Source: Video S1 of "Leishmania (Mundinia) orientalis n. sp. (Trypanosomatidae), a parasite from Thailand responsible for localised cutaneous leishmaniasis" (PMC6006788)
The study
The authors characterise a Leishmania isolate (strain LSCM4) grown from a skin biopsy of a patient in northern Thailand, using histology of the biopsy, light microscopy of cultured parasites and DNA sequence comparison with related Leishmania.

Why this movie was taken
It is part of the basic description of the parasite's culture form and accompanies images of fixed, Giemsa-stained promastigotes. It shows live Leishmania orientalis promastigotes in vitro. Promastigotes are the motile culture form, with a free anterior flagellum; the paper gives a body length of 5–15 µm. Cultures were kept in liquid medium (Schneider's insect medium or Medium 199, with foetal bovine serum); which medium was used for the movie is not stated, and the strain is presumably LSCM4. Single panel, transmitted light; no fluorescent marker is mentioned and there is no experimental treatment. Frame interval, magnification and scale are not given, and no clock or scale bar is seen in the frames supplied.

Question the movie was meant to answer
What do live promastigotes of this isolate look like in culture, how are they arranged, and how do they move?

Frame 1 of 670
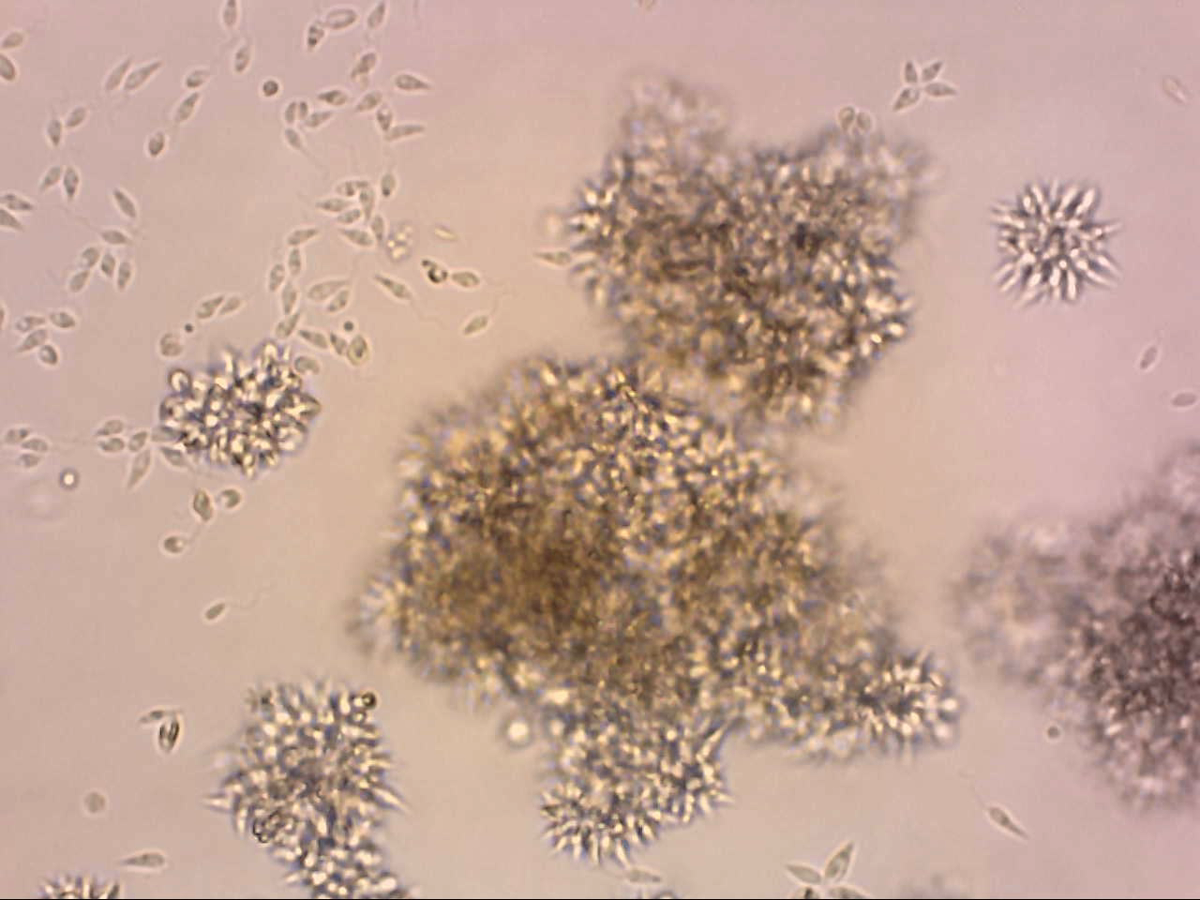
These are Leishmania promastigotes, the flagellated form that normally lives in the sand fly gut and that grows in insect-type medium. Each cell has a tapered body, stiffened by microtubules beneath its membrane, and one flagellum emerging from a pocket at the anterior end. In other Leishmania, waves running from flagellar tip to base pull the cell forward flagellum-first, while reversed, asymmetric beats turn it. With no treatment applied, the movie probes how this isolate swims and associates by itself.

The culture is now split between dispersed and aggregated parasites. Free cells are mostly spindle- or teardrop-shaped, some trailing a thin flagellum, and a few are rounder. Others gather in twos to fours, including a petal-like quartet meeting at one point. Larger groups form rosettes whose bodies radiate outward, and the biggest are thick, multilayered masses extending beyond the focal plane. In known rosettes the flagella meet at the centre; the outward-pointing bodies here fit that arrangement, though the central flagella are not resolved. Small groups could arise by adhesion or by incomplete separation after division, and large masses by continued growth or by merging of rosettes; one frame cannot distinguish these. Nor can it show which cells are beating, so motility remains to be seen.

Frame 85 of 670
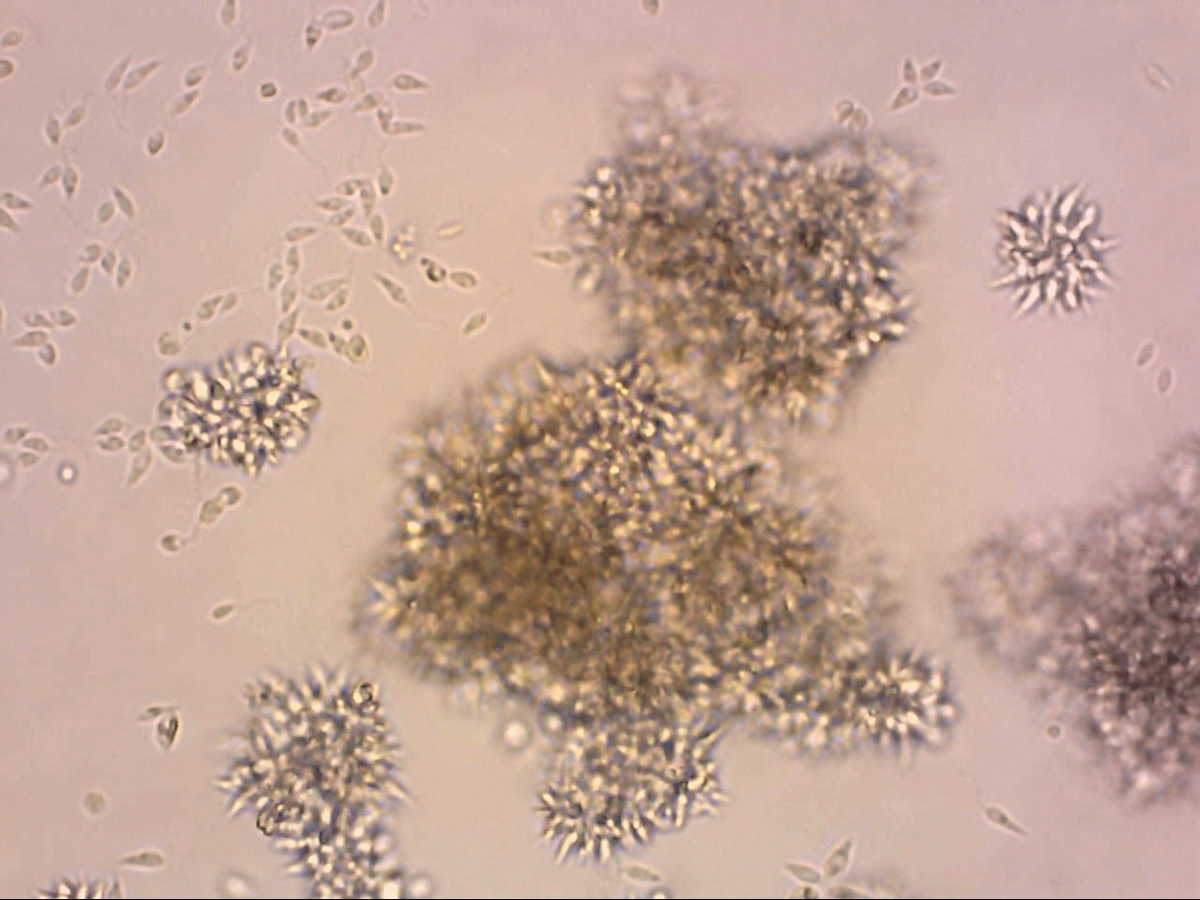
The parasites are alive and their flagella are working, but most of the motion turns cells in place rather than carrying them across the culture. The clearest case is the small cell between the left-hand rosette and the lower-left mass: its flagellum, longer than its body, carries several bends that change from frame to frame, while the body swings to and fro through a wide angle and strays less than about a body length. That fits a beating cell held by its flagellum. Most other free cells, including the petal-like quartet, barely move even where a flagellum is visible, so they are probably attached or beating too weakly to swim.

Two more cells move actively. Below the isolated rosette, one of a pair comes in beside its still neighbour and rocks there, its flagellum pointing away from the contact. Beneath the left-hand rosette, a plump cell repeatedly approaches and leaves a rounded neighbour. Such reversals are hard to get from steady drift.

In the aggregates, bodies re-angle against one another while each mass keeps its outline. The isolated rosette's bodies change direction and the group shifts slightly yet stays intact, as expected of cells held near their flagellar ends. No rosette merges or breaks up.

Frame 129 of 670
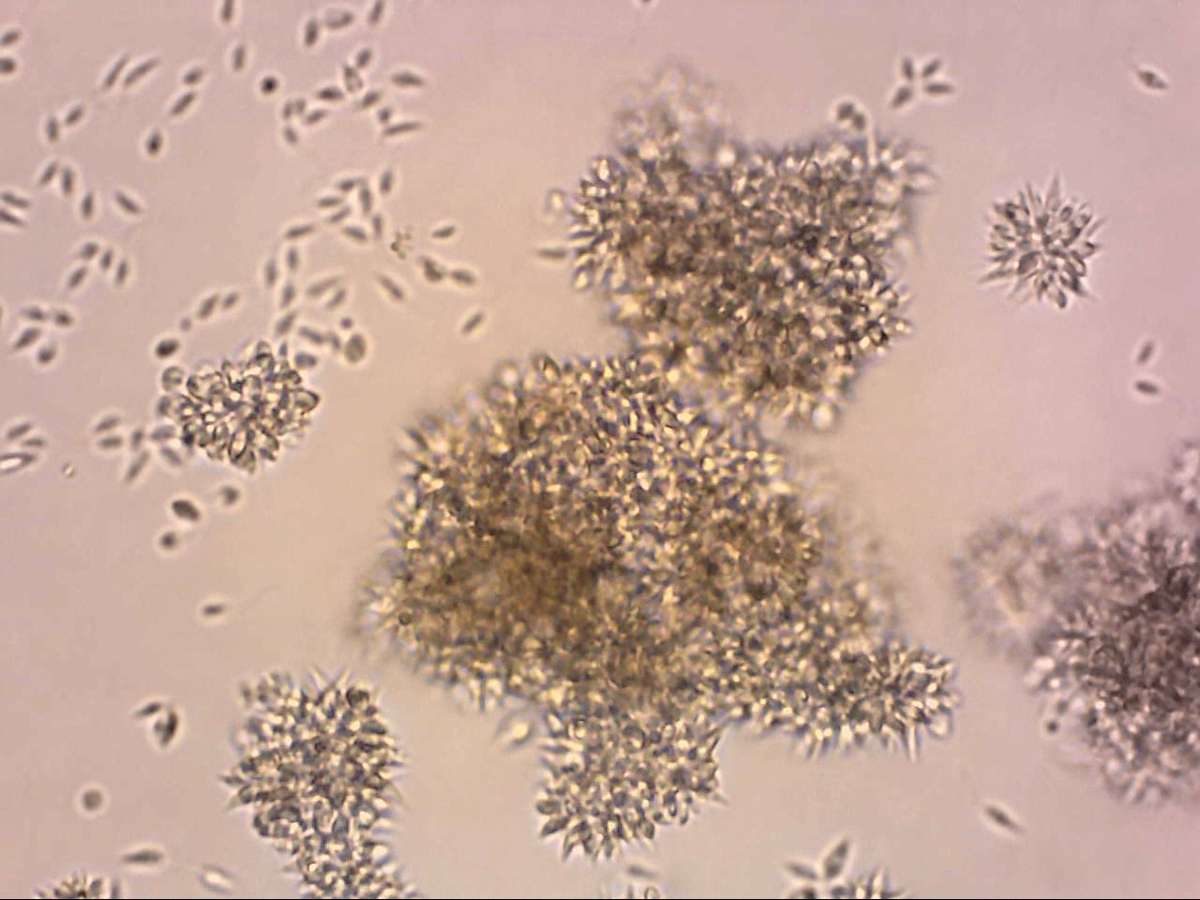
The culture contains motile promastigotes as well as a settled layer. A small dark body emerges from the gap between the central and right-hand masses and runs along the right-hand mass's near edge at about a body length every four to five frames. It moves against the slow drift of blurred bodies elsewhere, so it is very probably a swimming promastigote, although its flagellum is unseen. Below the isolated rosette, the lower cell of the pair leaves its neighbour, travels more than a body length away and is back beside it, lying crosswise, by the end. That out-and-back trip, while the neighbour hardly moves, also points to flagellar propulsion. Beneath the left-hand rosette, the plump cell again parts from its rounded neighbour.

As the focus shifts, densely packed bodies sharpen across the large masses while nearly all the free cells blur together and their flagella disappear from view; their darkening is optical, not a sign of death or flagellar loss. The masses are therefore several cell layers deep, probably rising above a single layer of settled cells. Bodies appearing in them are newly focused layers, not growth. The isolated rosette drifts slightly and its bodies re-angle without breaking up. No groups merge.

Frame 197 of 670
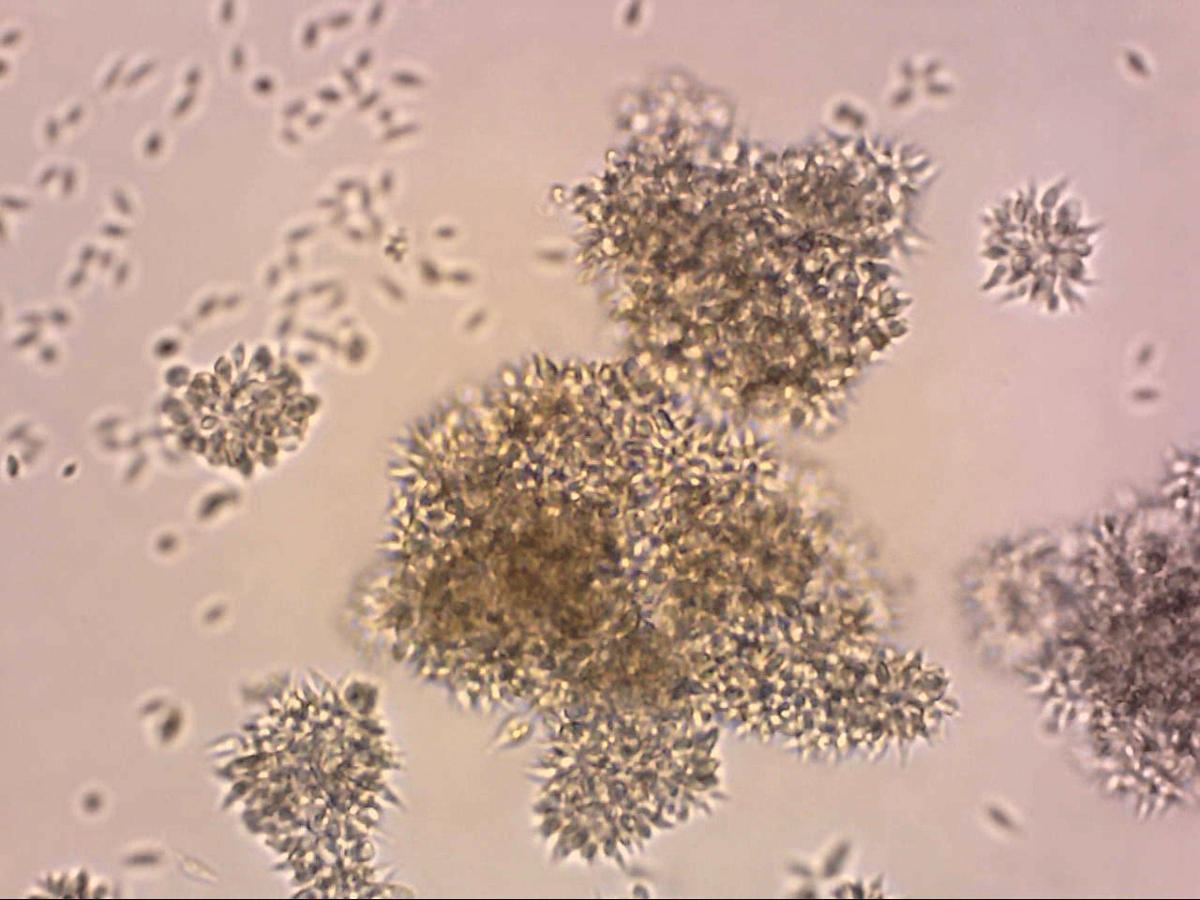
A promastigote swims freely while most of its neighbours stay put. The small body that had been running along the right-hand mass's edge turns out into the open water below the isolated rosette, curves back on itself and returns to the gap beside that mass's near lobe, ending close to the central mass's flank. It covers about a body length every three to five frames, several times faster than the drifting bodies nearby, and reorients as it turns. Passive drift cannot easily explain a loop; curving paths with occasional changes of direction are how wild-type L. mexicana swim (PMC6615630). The cell is defocused and its flagellum unseen. It is lost against the central mass, and joining is not shown.

Other free cells make short moves: the lone cell above the isolated rosette re-angles, the lower cell of the pair swings crosswise again beside its still neighbour, and the plump cell below the left-hand rosette returns to the neighbour it had left. Repeated contact and release means these meetings need not be stable adhesion.

The isolated rosette's bodies fan out differently while it stays intact, and the left-hand rosette shows its radial arrangement more clearly, partly through focus. The large masses keep their outlines without merging.

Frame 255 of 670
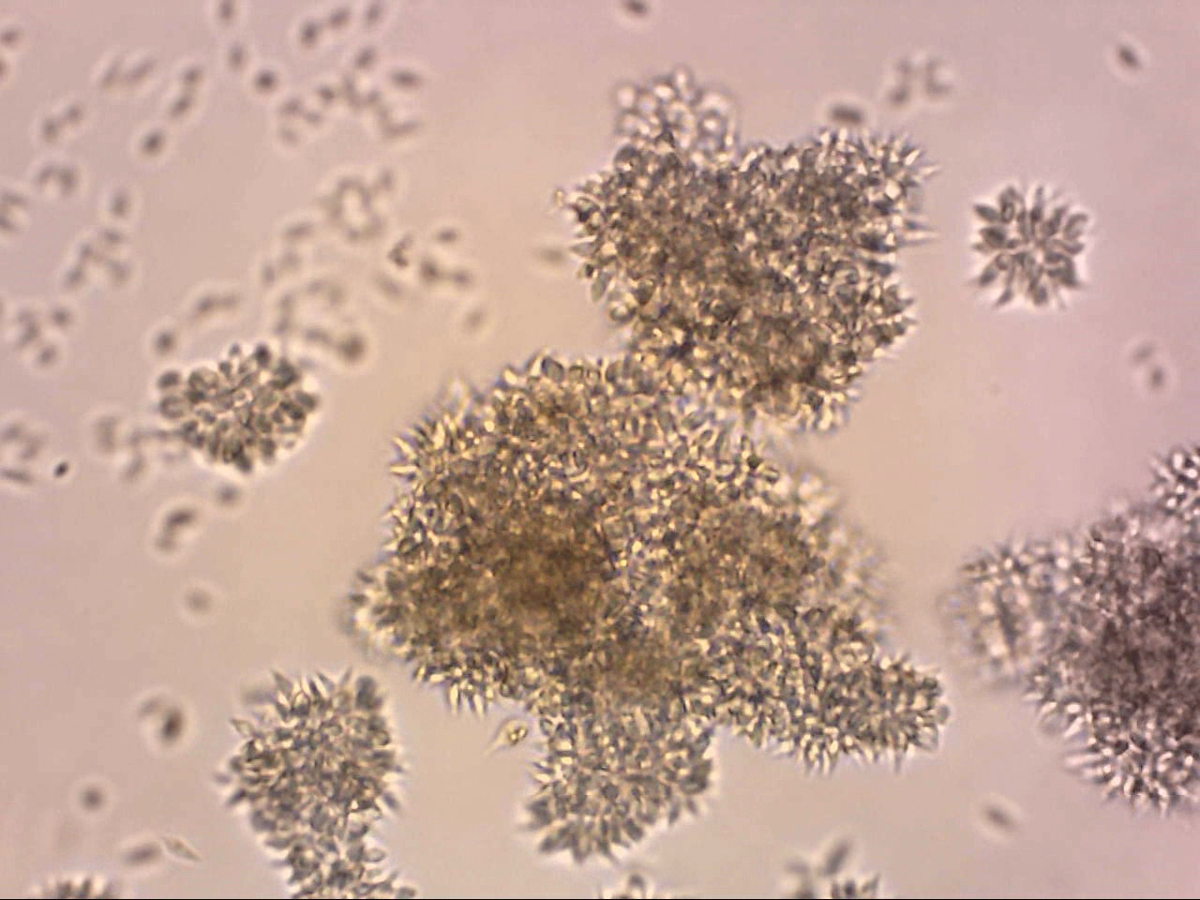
The large masses appear to be built from rosette-like units at several heights. As the focus moves through the culture, the small lobe on top of the upper mass and the lobe on the near side of the right-hand mass resolve into tapered bodies splaying from their edges, while most settled cells blur further. These lobes were already there, so this is not new aggregation. Their repeated radial packing would fit merged rosettes or outgrowths from one mass, and neither process is seen.

Movement remains local but is active. Of the pair below the isolated rosette, the lower cell swings out of its crosswise position, with several reversals, while its neighbour stays put, as expected of a beating cell pivoting around an attachment. Beneath the left-hand rosette, the plump cell leaves its rounded neighbour and swings across to lie beside another rounded cell farther from the rosette. Earlier it had returned repeatedly to the first neighbour, so it behaves more like a tethered or weakly swimming cell than like a drifting one. The isolated rosette shifts slightly and its bodies look shorter and blunter, partly from focus and probably from tilting. No group breaks up.

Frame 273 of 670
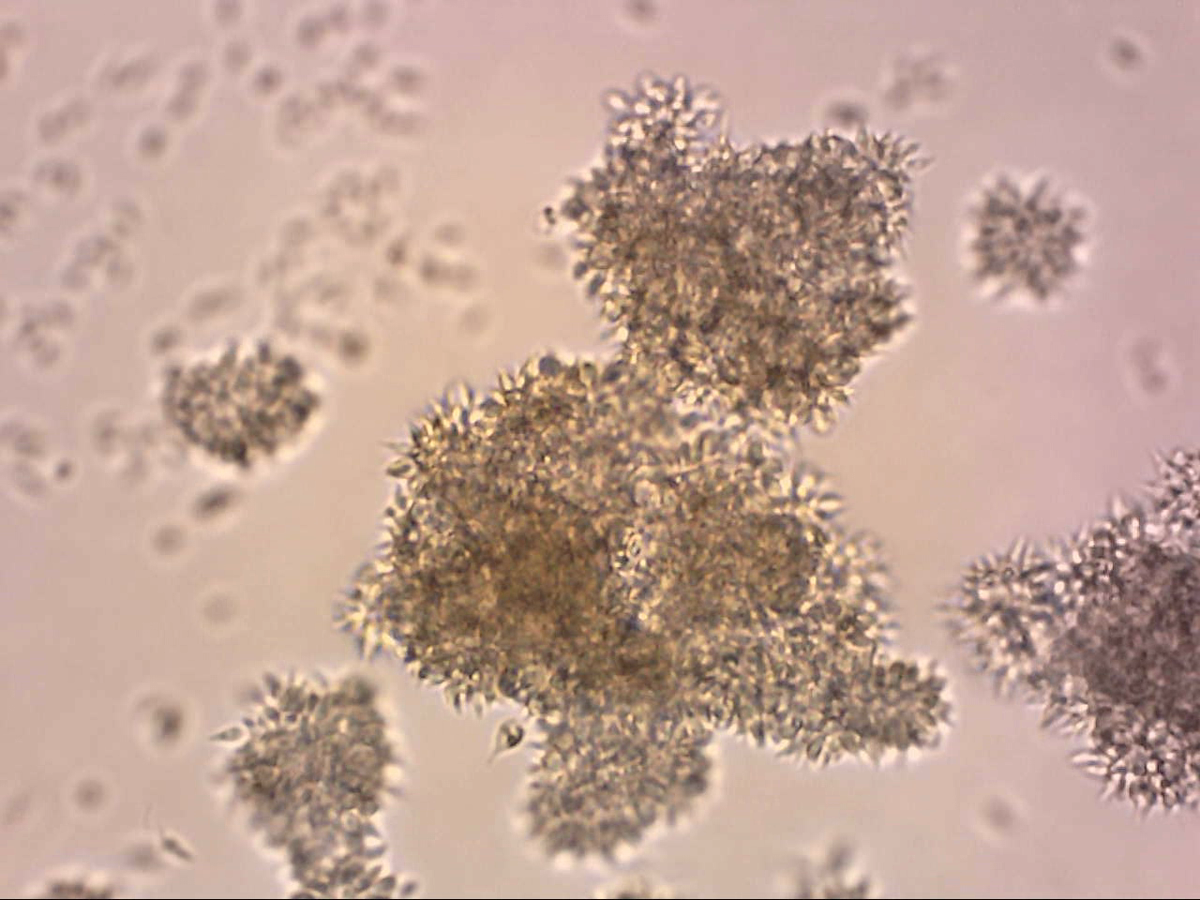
The rosettes now look like three-dimensional domes or balls of promastigotes rather than flat rings. As the focus moves farther from the settled layer, the open star of the isolated rosette gives way to many small, closely packed profiles across its middle, and the left-hand rosette changes in the same way. These are probably bodies angled toward the viewer and seen nearly end-on, so the fuller centres need not mean that cells have joined. The lobe on the upper mass now splays like a rosette, and bodies sharpen along the right flank of the central mass, strengthening the case for radial packing at several heights.

Movement is again local: below the left-hand rosette, a plump cell appears to shift toward it without visibly joining, and a slender cell beside the lower-left mass re-angles, probably by weak flagellar beating. The upper and central masses closely abut but keep separate outlines, so contact alone does not show merging.

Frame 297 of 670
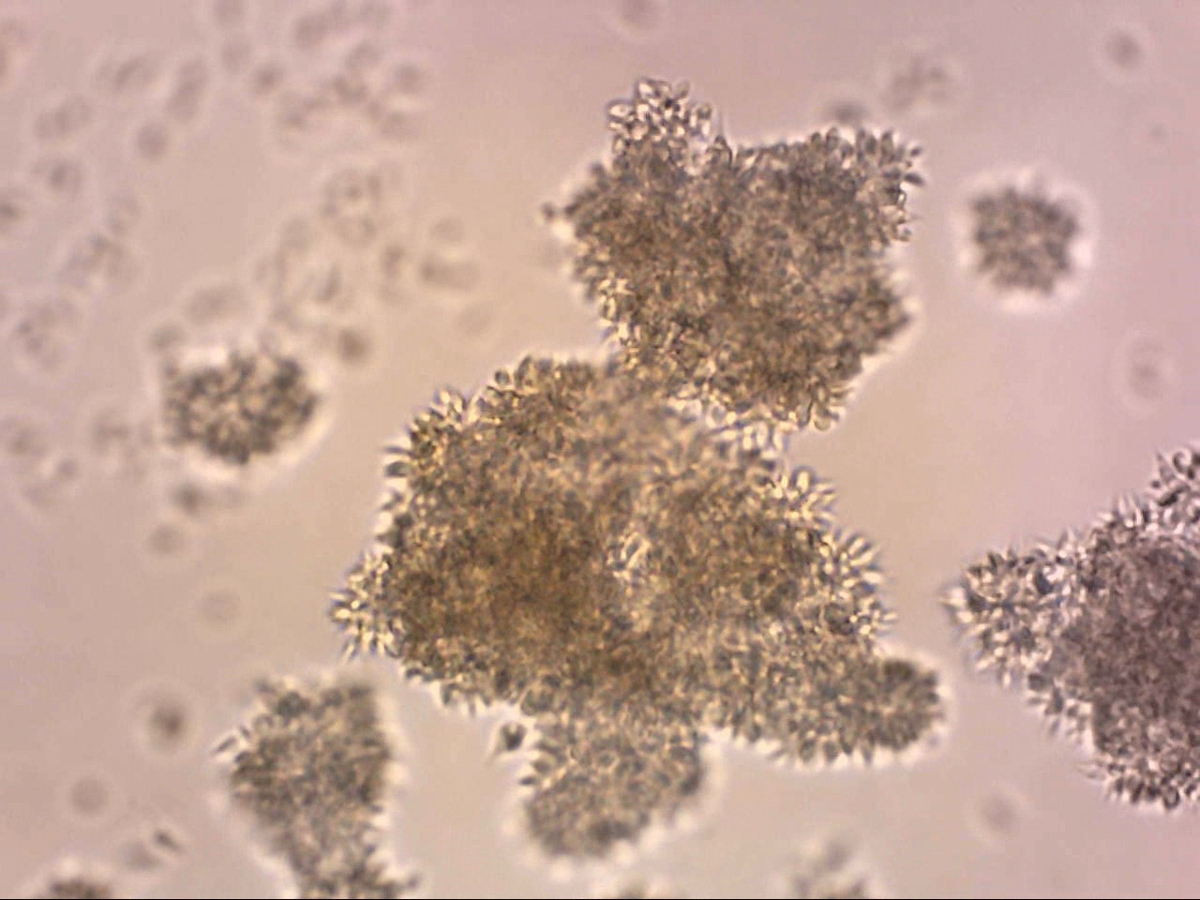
The aggregates differ in height, and the biggest masses stand above the small rosettes. As focus leaves the settled layer further behind, the isolated rosette loses its spiky rim and becomes a compact disc of small, blurred profiles, as expected near the cap of a dome. Along both flanks of the central mass, outward-pointing bodies become crisp at the same time. The rosette has therefore probably not shrunk or pulled its cells in. The lobe on the upper mass likewise shows blunter profiles, probably bodies tilted toward the viewer.

Little else changes. A teardrop-shaped promastigote beside the central mass holds its place with its narrow end pointing away, so it is either attached or barely beating; whether that end carries the flagellum is unresolved. The plump cell below the left-hand rosette appears to slip sideways as it blurs, giving no sign that it has joined. No group merges or sheds cells, so the aggregates remain cohesive, but how they formed is still open.

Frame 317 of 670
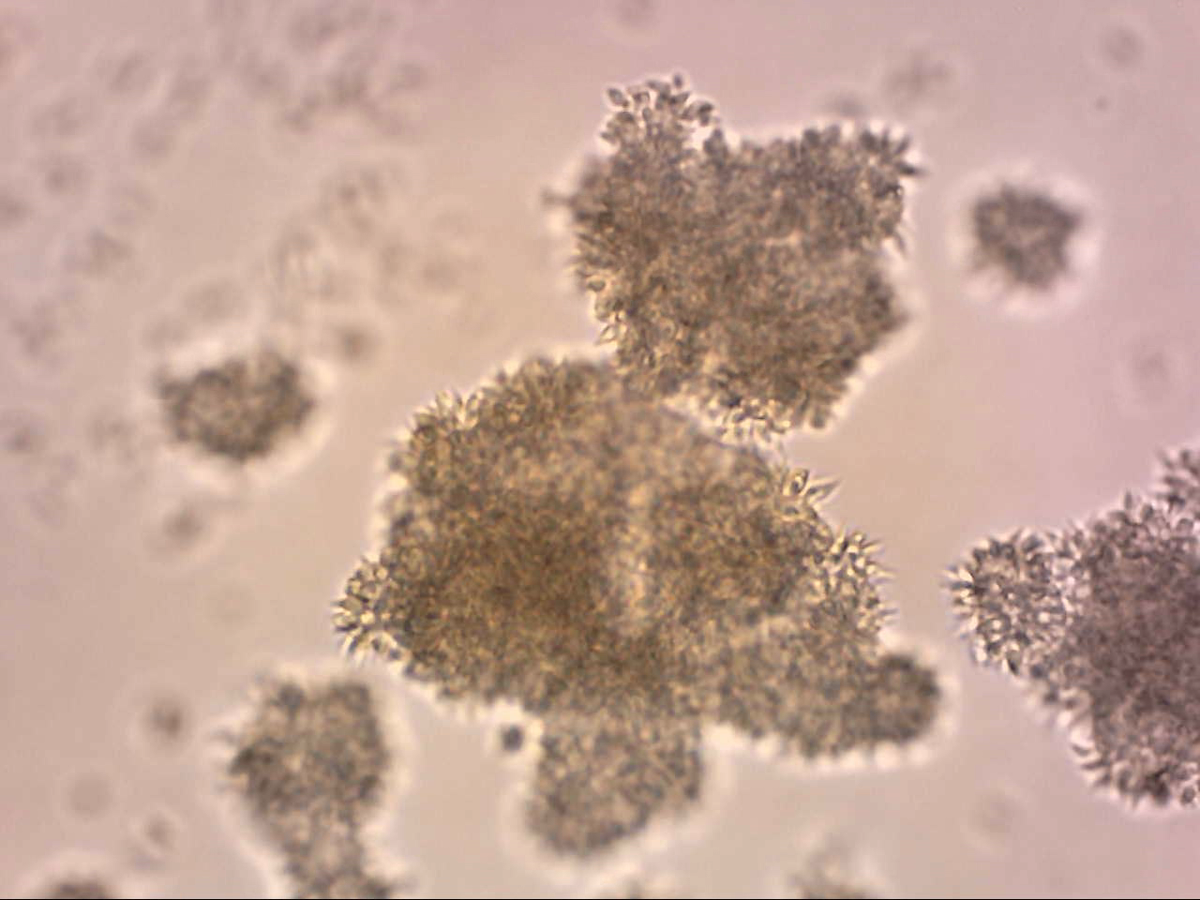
The aggregates keep their form while their inner organisation shows more clearly: the central mass now looks like several joined lobes rather than one even heap. As the focus climbs, its lower lobes and left shoulder soften, but the promastigotes at its left tip and right flank still splay outward sharply, and a paler band deepens between its two thick halves. That band is probably a groove with fewer cell layers, as expected where neighbouring units meet, though it could also be a fold in one growing mass. The lobe on the right-hand mass now resolves as a nearly complete rosette.

At the upper mass's far corner, rounded profiles give way to pointed ones, from focus or from cells tilting on their attachments. The teardrop-shaped cell becomes a dark dot without leaving its place, so it lies below the plane now in focus. It had stayed sharp after the settled cells blurred, so it is probably held beside the mass, above the substrate. No promastigote visibly joins or leaves a group, and no swimming is evident.

